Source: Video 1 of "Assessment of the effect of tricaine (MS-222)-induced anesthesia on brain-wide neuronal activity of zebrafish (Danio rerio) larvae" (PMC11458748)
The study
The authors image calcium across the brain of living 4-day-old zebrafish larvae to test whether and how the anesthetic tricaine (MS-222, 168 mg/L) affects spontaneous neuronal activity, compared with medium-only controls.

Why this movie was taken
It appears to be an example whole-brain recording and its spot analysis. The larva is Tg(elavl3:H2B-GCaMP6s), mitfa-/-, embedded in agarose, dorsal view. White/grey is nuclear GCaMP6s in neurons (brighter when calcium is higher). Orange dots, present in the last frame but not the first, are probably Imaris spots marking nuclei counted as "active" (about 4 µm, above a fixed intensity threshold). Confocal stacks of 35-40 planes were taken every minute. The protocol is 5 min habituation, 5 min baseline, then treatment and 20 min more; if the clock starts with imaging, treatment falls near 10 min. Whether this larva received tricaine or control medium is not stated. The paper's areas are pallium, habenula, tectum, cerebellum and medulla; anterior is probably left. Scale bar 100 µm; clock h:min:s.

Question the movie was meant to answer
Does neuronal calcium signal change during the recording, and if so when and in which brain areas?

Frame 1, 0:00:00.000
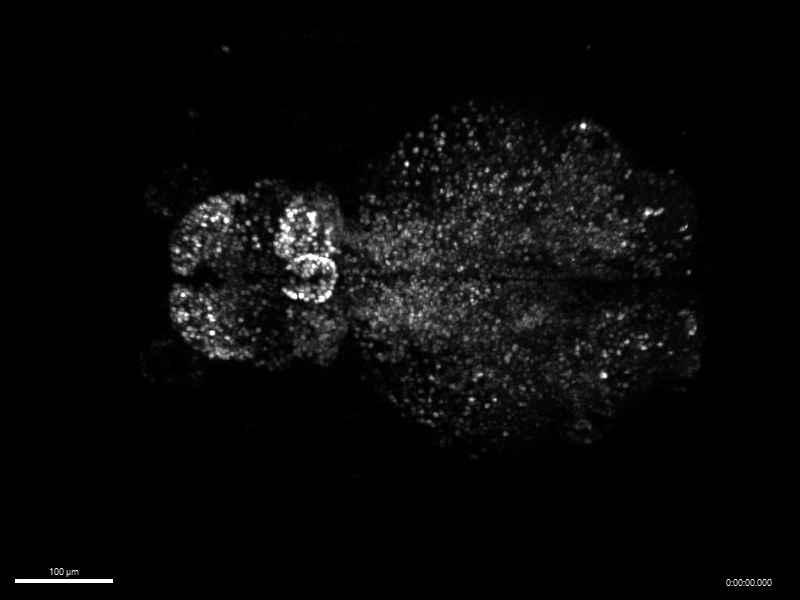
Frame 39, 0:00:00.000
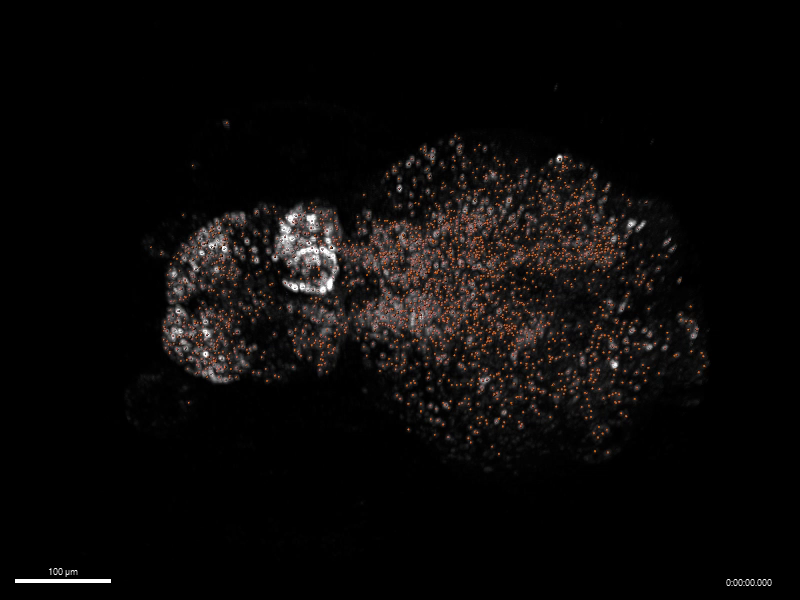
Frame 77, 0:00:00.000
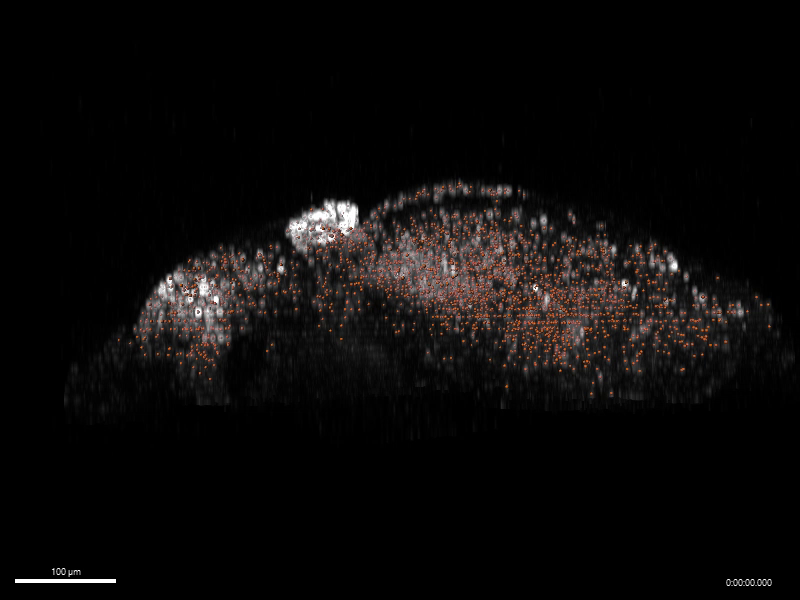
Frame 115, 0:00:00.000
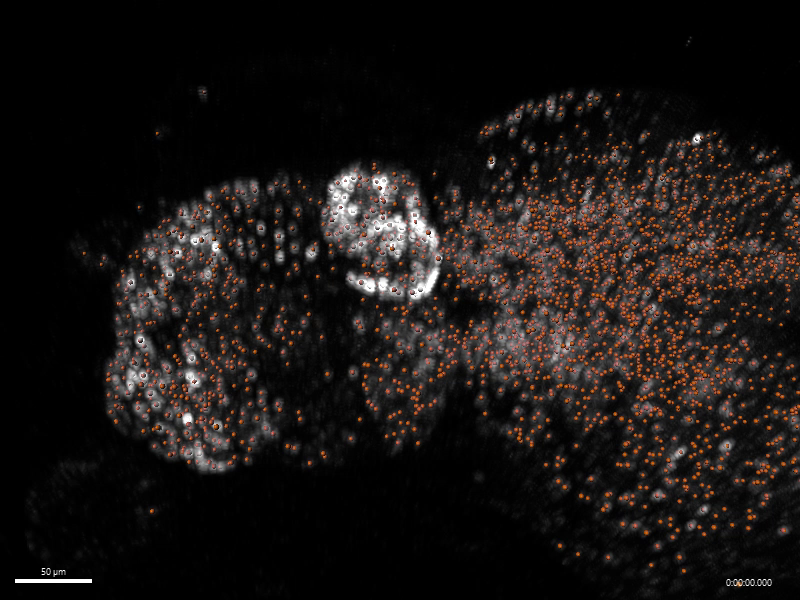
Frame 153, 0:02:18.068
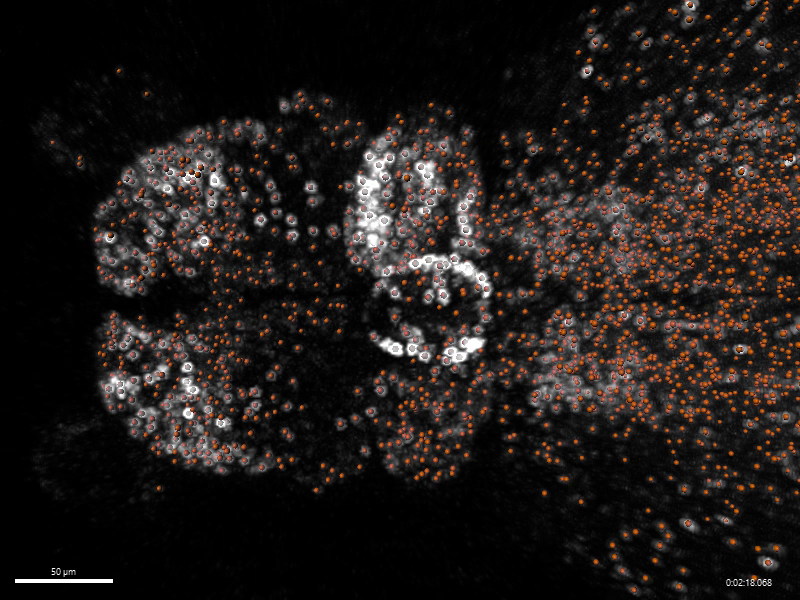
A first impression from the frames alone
Probable cerebellar groups become strongly bright while the forebrain dims. Frames: only isolated cells stand out there at time zero, but both groups are intense when they re-enter the view around 13 min, and they stay so to the end. Their onset was out of view, so it could precede the presumed treatment. Inference: loss of inhibition, sensory or motor drive after a solution change, calcium loading or slow focus drift could each cause it. A selective gain is unexpected if a sodium-channel blocker acts uniformly, although treatment is unstated.

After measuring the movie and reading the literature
Cerebellar patches brighten while forebrain dims, one larva
In one larva, very probably given the anesthetic tricaine, two mirror-image cerebellar patches end about 2.4 times brighter while the forebrain dims; the source paper already reports this opposite behaviour, and when the patches began to brighten cannot be seen.

What cannot be shown comes first. The cerebellum was out of view from about 2 to 11 min, there is no control movie and no calcium-independent reference, so neither the start of the brightening nor its cause can be tested here. All counts below come from one larva.

In that larva the cerebellum does not follow the forebrain. First and last frames have equal zoom. Two mirror-image patches behind the tectum end about 2.4 times brighter than they began, or 1.7 to 2.5 times by their brightest point. A scan of 507 overlapping boxes across the brain shows how local this is: the median box falls to 0.63 of its starting value, and all 11 boxes that at least double lie in or beside the patches. More than 1.5-fold gain occurs in 19 of 67 cerebellar boxes, 4 of 249 tectal boxes and none of 132 forebrain boxes. The median cerebellar box is unchanged, so this is part of the cerebellum. Bright peaks chosen in the first frame rise in 16 of 25 patch positions and in 0 of 62 neighbouring ones. The forebrain falls most steeply between 9 and 12 min.

Optics explains little. Neighbouring landmarks keep their place and the time-zero side view shows no matching cells, but the low cerebellar pattern match (0.22) and the narrowing forebrain keep a little room for depth drift.

The larva was very probably treated, since the supplement takes its pre-tricaine snapshots from this movie, and addition was planned near 10 min. A bright edge is visible at 11 to 12 min. Yet the fringes disagree: the lower one is high at 12 min and then declines, while the upper one starts below its initial value and climbs. No speed can be claimed. The paper's own tricaine larva is already dark there at 0 min, so an earlier start remains a serious rival; its control larva shows no such change.

The source paper already has the finding: cerebellum 112%, pallium 41%, habenula 48% of baseline, called unexpected and supported only post hoc. Its worked example gives 117%. The movie adds that, in one animal, brightness rises with spot number nearly unchanged (about 279 to 271). Lost inhibition, sensory feedback and calcium loading are all untested.

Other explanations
1. Cerebellar activation starting before the drug (spontaneous, light or handling); about 27%. For: Figure 4B at 0 min is darker than at -5 min; onset unseen here; one fringe was already at its maximum range by 12 min. Against: it lasts to 29 min; Figure 4A control does not show it.

2. Focus or depth drift; about 7%. For: early-late pattern correlation only 0.22 in the cerebellar window, against 0.51-0.71 at neighbouring landmarks; the pallial outline narrows and midline cells appear. Against: side view at time 0 shows no matching bright cells (not calibrated against the dorsal view); landmarks shift 4 px or less; 16 of 25 early patch peaks brighten in place.

3. Display rescaling or rendering; about 1%. Against: 55 of 62 neighbouring peaks fall while patches rise; drawing spots lowers values, 41 to 31.

4. Pathological calcium loading, a variant of 1 or of the best reading; a sustained plateau permits it and one-minute volumes cannot separate it from firing.

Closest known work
PMC11458748 (source, opened): same experiment, same result by active-cell count. Left as new: only that in this one larva the gain is in brightness and concentrated in two patches; Figure 4B already shows a compact band and Sup. 3 is unseen.

PMC8996001 (opened at passages): same tricaine dose, calcium imaging in pretectum and one hindbrain region reaching the cerebellum; fewer stimulus-related neurons; calcium surge with cooling. The passages returned report no cerebellar rise with tricaine.

PMC5583756 (opened at passages): cardiac arrest gives a calcium wave from hindbrain to midbrain to forebrain in 15 of 26 larvae, with overload, about 1800 s after arrest. Differs: here the rise is local, earlier, and the forebrain falls.

PMC11790490 (opened at passages): MS-222 as background only.

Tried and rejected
My earlier claim of a fast rise within 1-3 min of drug is withdrawn: the upper fringe was below its starting value at 12 min and strips at 9-11 min were partly out of view. Forebrain alignment of early volumes to frame 30 was weak because the camera pans. Fixed cerebellar boxes mixed field-of-view entry with brightness and were replaced by tracked ones. The tracked offset fits the far caudal cells badly (30 at 18 min, 55 at 29 min; frame 1, 69), so landmark controls are used only for start versus end. One script failed on an unsupported option. Five literature searches found no independent report of tricaine raising cerebellar calcium.

